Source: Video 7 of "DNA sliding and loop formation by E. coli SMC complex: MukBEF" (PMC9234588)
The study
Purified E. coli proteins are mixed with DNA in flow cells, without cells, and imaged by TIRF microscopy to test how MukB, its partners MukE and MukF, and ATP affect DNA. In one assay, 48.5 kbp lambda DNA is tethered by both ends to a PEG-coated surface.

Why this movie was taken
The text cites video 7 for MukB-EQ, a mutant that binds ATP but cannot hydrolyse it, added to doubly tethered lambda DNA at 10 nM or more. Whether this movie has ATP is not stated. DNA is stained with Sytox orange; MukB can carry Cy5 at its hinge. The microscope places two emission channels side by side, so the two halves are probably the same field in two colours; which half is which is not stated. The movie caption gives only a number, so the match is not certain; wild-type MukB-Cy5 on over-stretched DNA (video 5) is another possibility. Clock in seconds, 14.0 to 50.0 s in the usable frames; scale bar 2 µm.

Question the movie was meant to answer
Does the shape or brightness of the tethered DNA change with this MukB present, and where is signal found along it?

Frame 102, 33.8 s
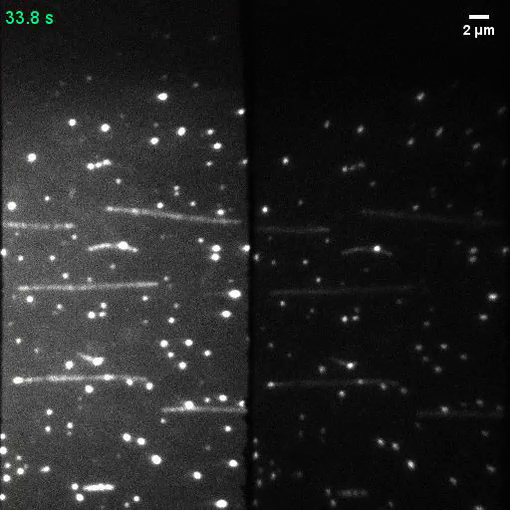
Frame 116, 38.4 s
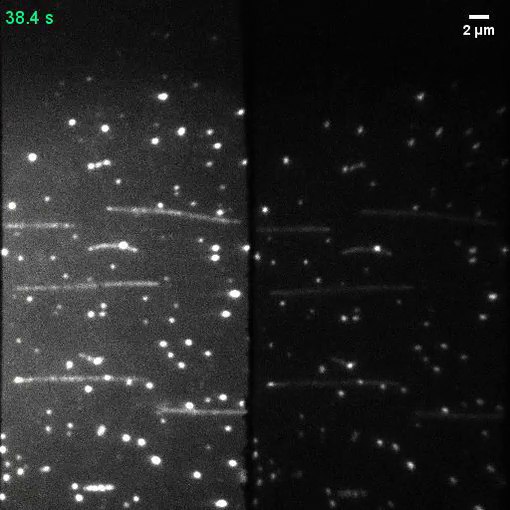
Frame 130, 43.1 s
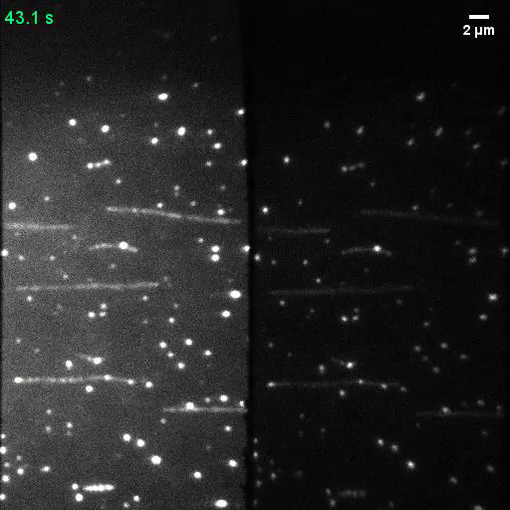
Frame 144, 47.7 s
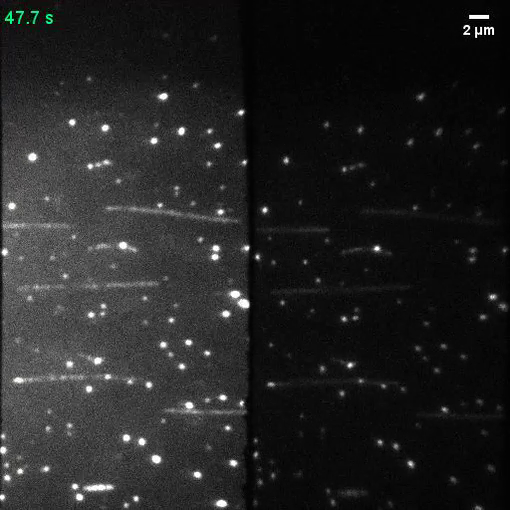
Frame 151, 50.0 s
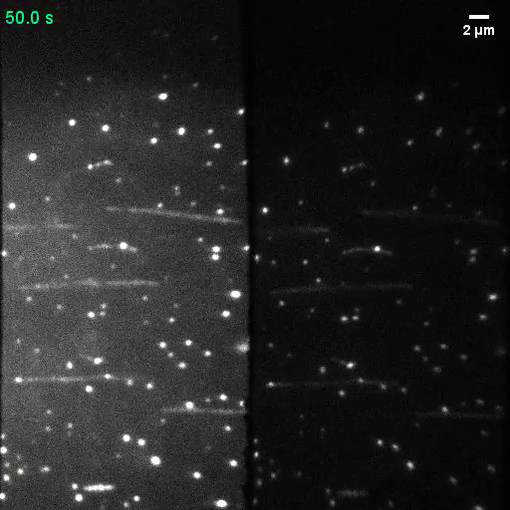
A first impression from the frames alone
MukB coat breaks into blocks with gaps while the DNA stays continuous. Seen: the early coat is continuous, but from about 38 s a gap returns at one place. By 46 to 48.7 s it deepens and a second appears, leaving separate blocks. The DNA view is mostly continuous there, except for brief dimming of both views. Random bleaching of a dense, even coat should leave a grainy but roughly even line. Blocks with gaps could mean initial differences in MukB density, or cooperative release in which whole stretches leave. The few labels left late in the movie also make chance gaps likely, so this is a lead only.

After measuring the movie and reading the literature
Patchy MukB coat fits random dye bleaching
A fluorescent MukB coat on one stretched DNA looks broken into blocks late in the movie, but dye on the glass fades about as fast, and random fading of the few labels left can make gaps this deep.

Two tests that would settle the cause, a refill with fresh labelled MukB and a change of laser power, cannot be done on a finished movie. What follows compares decay rates and label counts.

The movie shows wild-type MukB-Cy5 on over-stretched lambda DNA, not MukB-EQ: the supplement's fifth legend describes it, with Cy5 on the left, and Fig. 2C appears to show the same middle tether. Fig. 2D presents its Cy5 loss as bleaching.

The observation holds on one of five tethers. A region near mid-span sinks from 0.8-0.9 of the tether's mean to 0.41, and another 3 µm away from about 0.8 to 0.56; the bright far block is present from frame 71. DNA remains at both gaps, a little low at the second. The striking frame 147 is exaggerated by dimming of the whole tether in both views, most simply DNA leaving the evanescent field (inference).

Release of whole stretches is not supported. Between frames 81-100 and 136-151, the five tethers keep 0.46-0.60 of their signal; 24 spots with no detectable DNA keep 0.48 (0.36-0.61). MukB on DNA therefore loses signal no faster than dye elsewhere on the surface. A single label is about 210 counts (20 last steps, uncertain by about twofold), leaving roughly 130 labels on the middle tether, about seven per 0.8 µm bin. Simulated random bleaching of a uniform coat gives the observed unevenness (CV 0.31; simulated 0.21-0.40) and deepest bin (0.45; 0.28-0.67). Local departures imply a loss unit of 140 counts, against about 2,200 if 1 µm stretches left together; half-cooperative loss is disfavoured (P at most 0.045), a quarter is not excluded.

Three results lean the other way. The longest gap appears in 10% of uniform-coat simulations, and 4% if a label is only 150 counts. The short lower-right tether implies a larger unit, 278 counts (P 0.02-0.15), from four bins beside a bright spot. The lower tether's deepest bin has P 0.04 at 150 counts. Allowing the coat its measured early unevenness raises the first to 10-29% and the third to about a third or more. The gap was also chosen by eye. Initial unevenness probably contributes, but the early-to-late correlation (0.72) is what a bleached Poisson coat gives (0.69), so it cannot be separated.

No other movie I opened has a comparable coat (0 of 5). The first reader's premise, that random bleaching leaves a nearly even line, fails at this label number. The most likely answer is ordinary bleaching, a cause the paper names, though it does not show the late gaps.

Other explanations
(a) Cooperative release of stretches, about 5%. If all loss on the middle tether were in 1 µm domains the unit would be about 2,200 counts and CV 0.91. Half-cooperative loss in 0.3-2 µm domains: P 0 to 0.045 for the unit. A quarter-cooperative share: P 0.045-0.165, not excluded. Against: no-DNA spots decay alike. For: the longish gap run and the lower-right tether's large unit.
(b) Initial density differences as sole cause, about 5%; as a contribution likely. Gap B and the far block are visible from frame 71, and early-late correlation is 0.72, but a bleached Poisson coat gives 0.69. Using the early profile raises P for the gap run to 0.10-0.29. The profile before about frame 70 is partly saturated.
(c) DNA leaving the TIRF field: correlated dips in both views at single frames (82, 106, 121-126, 147). Cannot alone make the lasting gap A, where late DNA is 0.95 of span mean.
(d) Neighbour-spot background: made false dips in my first analysis; the gaps remain after correction.
(e) Sytox leak into the Cy5 view: 0.94 of 5.92 before the red laser, so about 1 of 26 late counts; negligible.

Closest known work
PMC9234588 (opened): nearest; same movie, near-even coat and a bleaching curve; lacks the late profile. Nothing biological is left as new, only a count-based check that late patchiness is expected from bleaching. PMC4725763 (passages opened): B. subtilis SMC forms clusters on flow-stretched DNA; related protein, but clusters arise by binding and condense DNA, not by block-wise loss. PMC4937444 (passages opened): bulk MukB-DNA binding, salt-sensitive on linear DNA; no imaging. PMC13539107 (abstract in search only): eukaryotic SMC condensates that recover after bleaching; not opened. Other searches gave nothing closer.

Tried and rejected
Column-wise side background: false dips at x about 65 and 88. First step finder: bright multi-label spots, median 1278, rejected. 'Up' tether path followed the wrong object, redone. In a check the off-tether spots were not checked for DNA; a check checks: 24 of 35 have none detectable, and the result holds (0.48). Gap edges were only followed in 10-frame windows: low stretches near x 46-79 come and go and merge, with no clean edge retreat; short movements cannot be excluded. Positive control: simulated domain release is clearly detected when all loss is cooperative.

